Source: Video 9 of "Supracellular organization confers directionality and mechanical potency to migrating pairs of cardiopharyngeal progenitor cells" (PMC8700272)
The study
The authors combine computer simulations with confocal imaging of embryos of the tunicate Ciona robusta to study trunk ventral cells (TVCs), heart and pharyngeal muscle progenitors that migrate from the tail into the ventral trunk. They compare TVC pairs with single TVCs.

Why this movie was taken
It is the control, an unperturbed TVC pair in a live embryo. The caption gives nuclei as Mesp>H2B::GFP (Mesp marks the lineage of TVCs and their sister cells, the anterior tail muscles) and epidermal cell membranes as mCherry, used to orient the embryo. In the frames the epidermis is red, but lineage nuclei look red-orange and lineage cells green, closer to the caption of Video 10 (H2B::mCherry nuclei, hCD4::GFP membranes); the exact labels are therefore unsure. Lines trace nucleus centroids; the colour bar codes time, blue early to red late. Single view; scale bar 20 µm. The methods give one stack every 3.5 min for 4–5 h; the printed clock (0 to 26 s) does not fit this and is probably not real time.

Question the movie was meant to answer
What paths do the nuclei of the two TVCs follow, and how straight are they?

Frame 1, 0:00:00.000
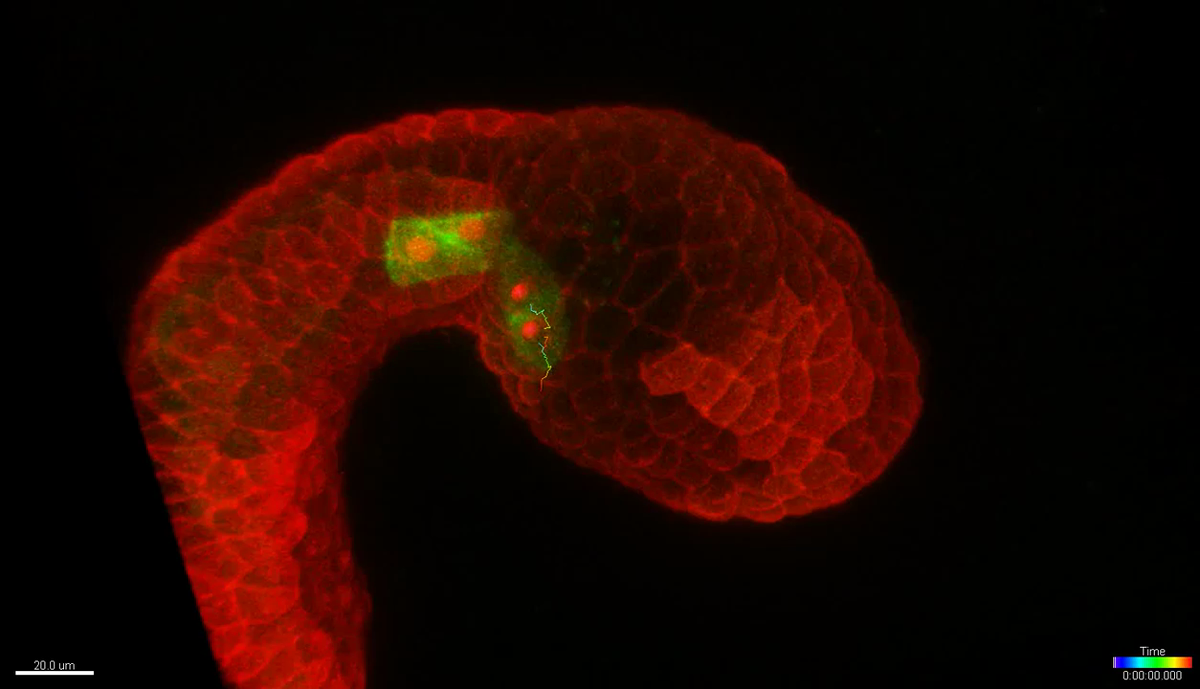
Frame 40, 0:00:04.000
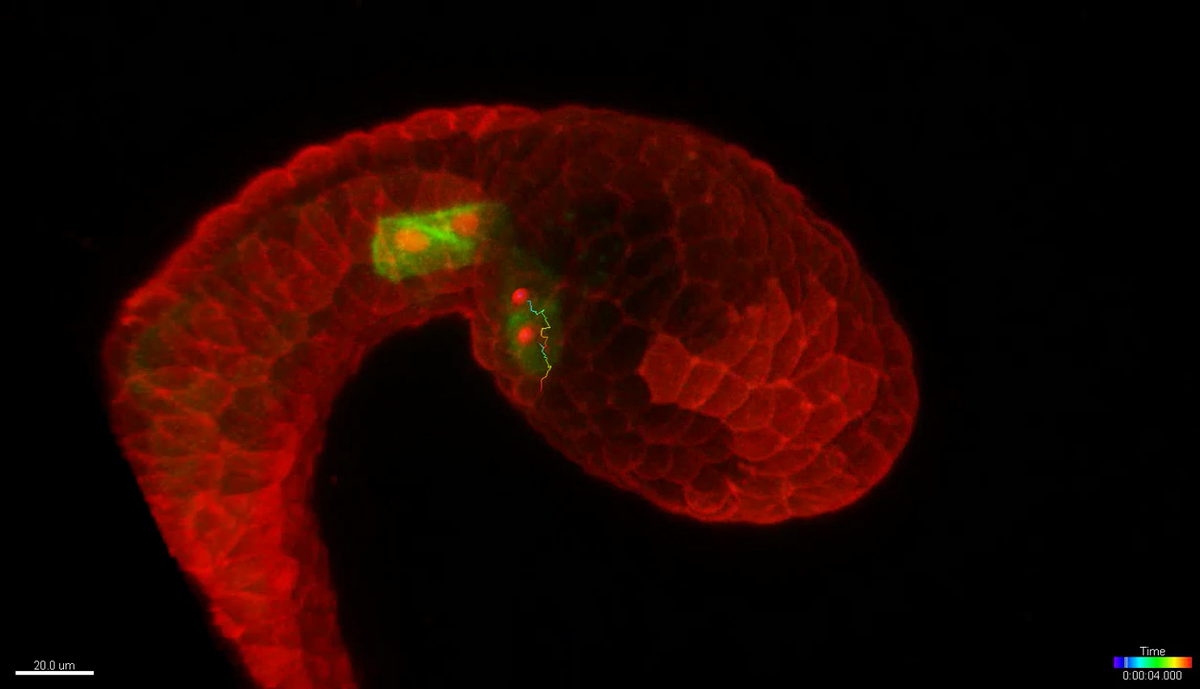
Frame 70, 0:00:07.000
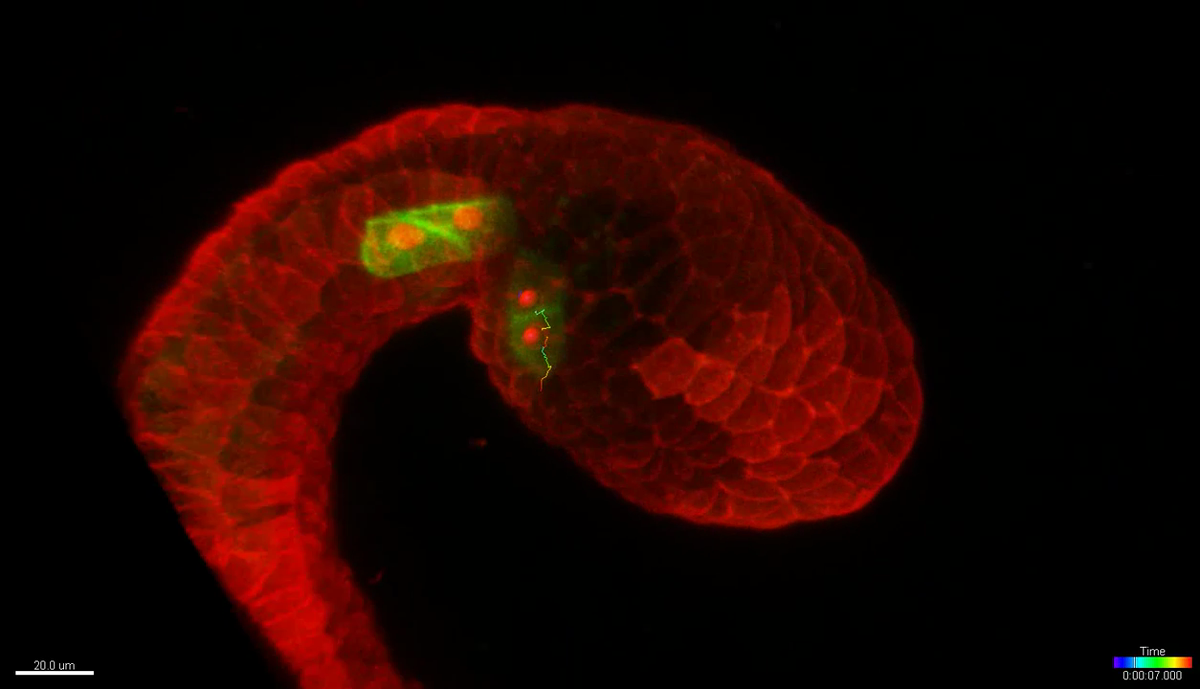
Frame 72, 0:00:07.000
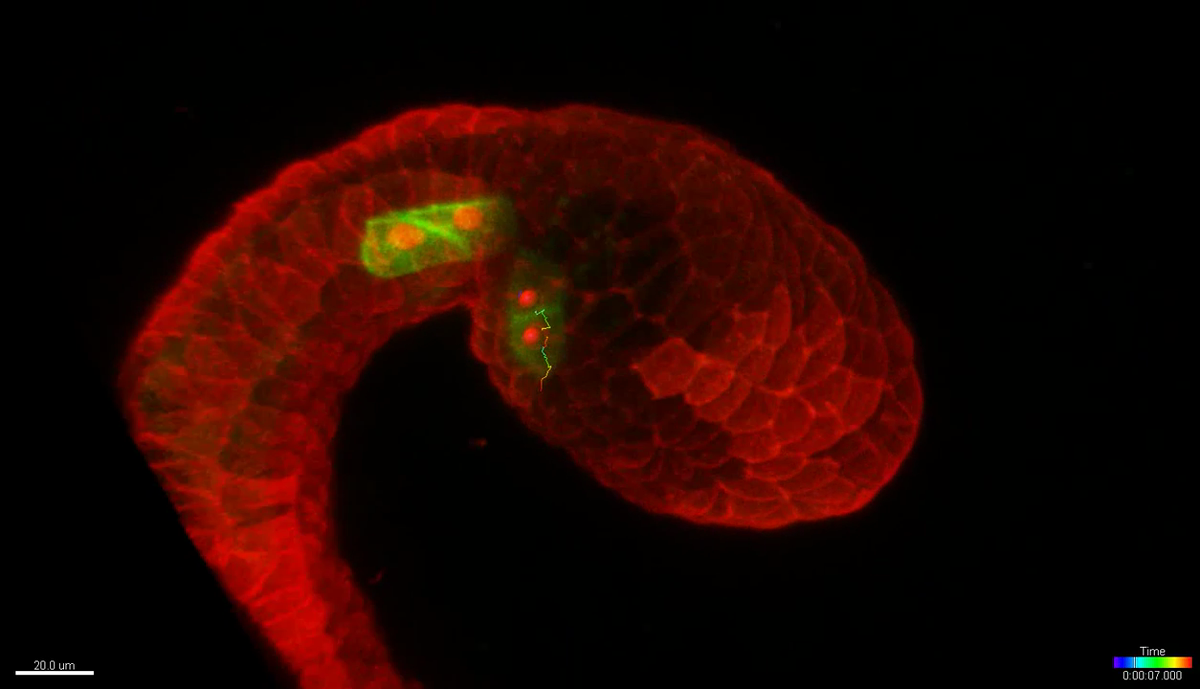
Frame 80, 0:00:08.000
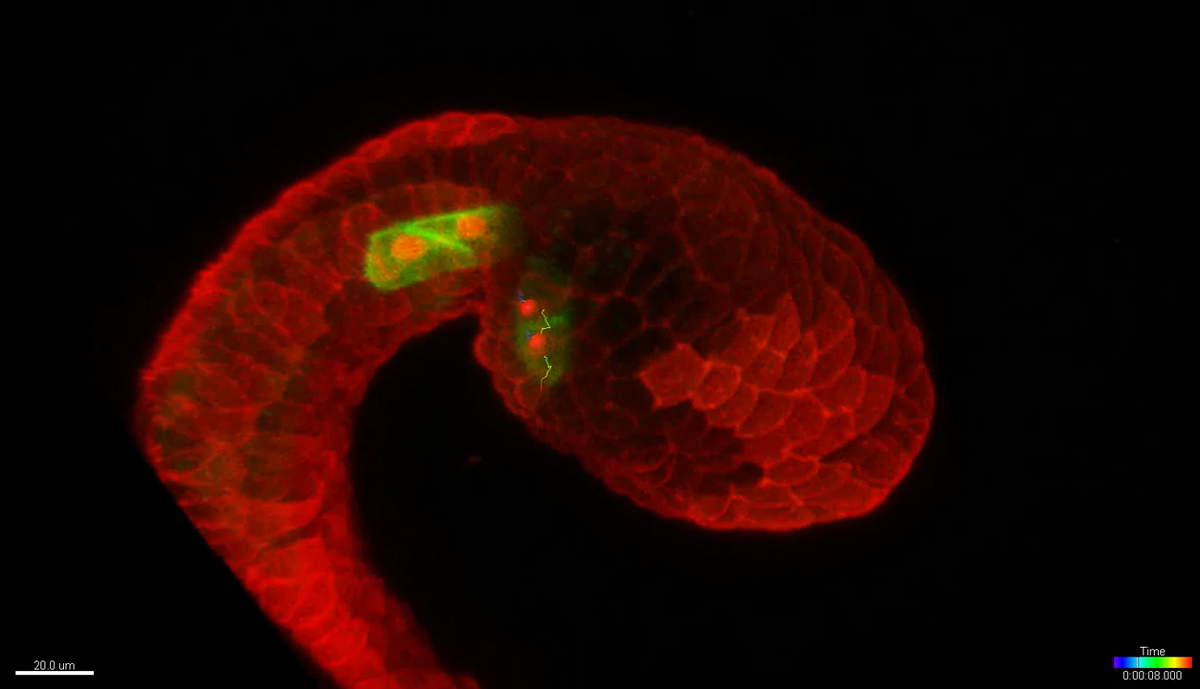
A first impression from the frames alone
Tail epidermal cells change from irregular polygons to a ladder of narrow cells elongated across the tail, while the tail itself lengthens. Seen: up to about frame 40 the flank cells are broad, irregular polygons. From about frames 90-140 they narrow along the tail axis. By frames 171-261 the dorsal half is a regular stack of thin cells, long in the dorsoventral direction. This corrects notes 5 and 9, which treated the preserved pattern as bending only. Known: ascidian tail epidermis settles into a small number of longitudinal rows as the tail elongates. Inference: passive stretching by the elongating notochord should lengthen cells along the tail, so the opposite shape suggests active circumferential elongation and intercalation, or resistance to axial stretch. The movie also contains an epidermal morphogenesis record that the TVC question does not use.

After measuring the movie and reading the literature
Tail skin cells merge into a ladder
In one sea-squirt embryo, as the tail lengthens, a strip of skin cells on its upper flank goes from a jumble about two cells deep to a single row of cells stretched around the tail like ladder rungs; what drives this was not tested.

The tests that would settle the cause, 3D unrolling, neighbour tracking and blocking the notochord or epidermal myosin, cannot be run on this projected movie. What follows is a change in shape; its cause is untested.

The movie follows two migrating heart progenitors, but its orientation marker also records the tail skin. It holds about 27 distinct time points, each repeated ten times. At first the upper flank behind the labelled muscle cells is a patchwork about two cells deep between a dark dorsal row and a dark ventrolateral row (frames 5-65). By frames 85-145 many cells are wedges pushed between one another, and by frame 195 they form one row.

In this one embryo, at least 10 of 13 outlined dorsolateral cells are 1.69 or more times longer across than along the tail at frame 265; at frame 5 at most 5 of 18 exceed 1.43. Membrane direction, positive when membranes run across the tail, rises from 0.24 (0.08-0.32 over the first four samples) to 0.67. The strip below shows no trend (0.15 to 0.18, range -0.05 to 0.27), which argues against brightness or scaling as the cause.

Some measurements are weak or contrary. The cell ratio is not monotone, falling to 1.39 at frame 195; cell density along the row is too erratic to show that cell number is conserved; ventrolateral cells are few and poorly outlined; late lengths include glare.

Two details of the first reading change. The measured ladder is in the dorsolateral row, not the whole flank, and cells hardly narrow along the tail (27 to 29 px); they mainly lengthen across it. Meanwhile tracked points on the row boundary spread from 140 to 213 px. Evenly stretched fixed neighbours would lengthen along the tail, which is not seen. Interdigitation of two ranks fits best, but no neighbour exchange was counted, and rolling of the tail may contribute.

Ladder-like rows also appear by eye in videos 7, 8 and 10, unmeasured; row specificity was not tested there.

The source paper uses the epidermis as substrate and orientation marker, in the passages and in Figs 3 and 4 as read; Figs 1, 2 and 5 were not opened. That ascidian tail epidermis is arranged in longitudinal rows is known (PMC10986139). What is left is a live view of one row forming, and closely related work that I recall but could not retrieve may already cover it. I judge this normal tail morphogenesis of a known kind.

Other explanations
1. Rolling of the tail brings already narrow cells into view (about 15% as main cause; may contribute). For: projection, tail swings, dorsal edge brightens. Against: mosaic landmarks such as the dark wedge cell near (335,250) at frame 105 and (285,275) at 265 stay in view and change shape by eye; seen in other embryos at other angles. Not excluded without 3D.

2. Passive even stretch along the tail only (under 5%). Predicts longer cells along the tail; not measured.

3. Oriented cell division (about 5%). Epidermal nuclei are unlabelled; not excluded.

4. Brightening or display scaling. Local contrast normalisation used, neighbouring band shows no trend. Dorsal glare inflates late across-tail lengths.

5. Unbending of the tail changes spacing but would not by itself turn two ranks into one (inference).

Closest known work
Nearest opened: PMC10986139 (keyword passages): ascidian tail epidermis is patterned into dorsal and ventral midlines, four medio-lateral rows and two lateral rows. Same row layout. Left over: a live view of one row forming and its cells lengthening across the tail; passages read do not describe this.

PMC10334666 (keyword passages): Ciona epidermal gene expression, cellulose, tail elongation; no rung-shaped cells in passages read.

PMC10054466 (keyword passages): optogenetic myosin suppression lengthens epidermal cell boundaries; not tail rows.

PMC8718802 (keyword passages): Ascidiella stages; tail lengthening, no row shape.

PMC1934933 (keyword passages): muscle cells in Ciona tail elongation, not epidermis.

From memory and untested, not returned by searches: Admp and ventral epidermal intercalation in Ciona tail bending; older accounts of eight epidermal rows. These may well already cover the finding.

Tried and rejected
Polar unwrapping round a fixed centre: centre fell in tissue at early frames, so axes were dropped. Global watershed overlay failed to draw and was replaced by a seam-based version. Flow points 5-8 cluster off the seam early and were not used. Cell density as proof of conserved cell number: withdrawn, too erratic. 'Whole flank becomes a ladder' and 'cells mainly narrow along the tail': not supported.

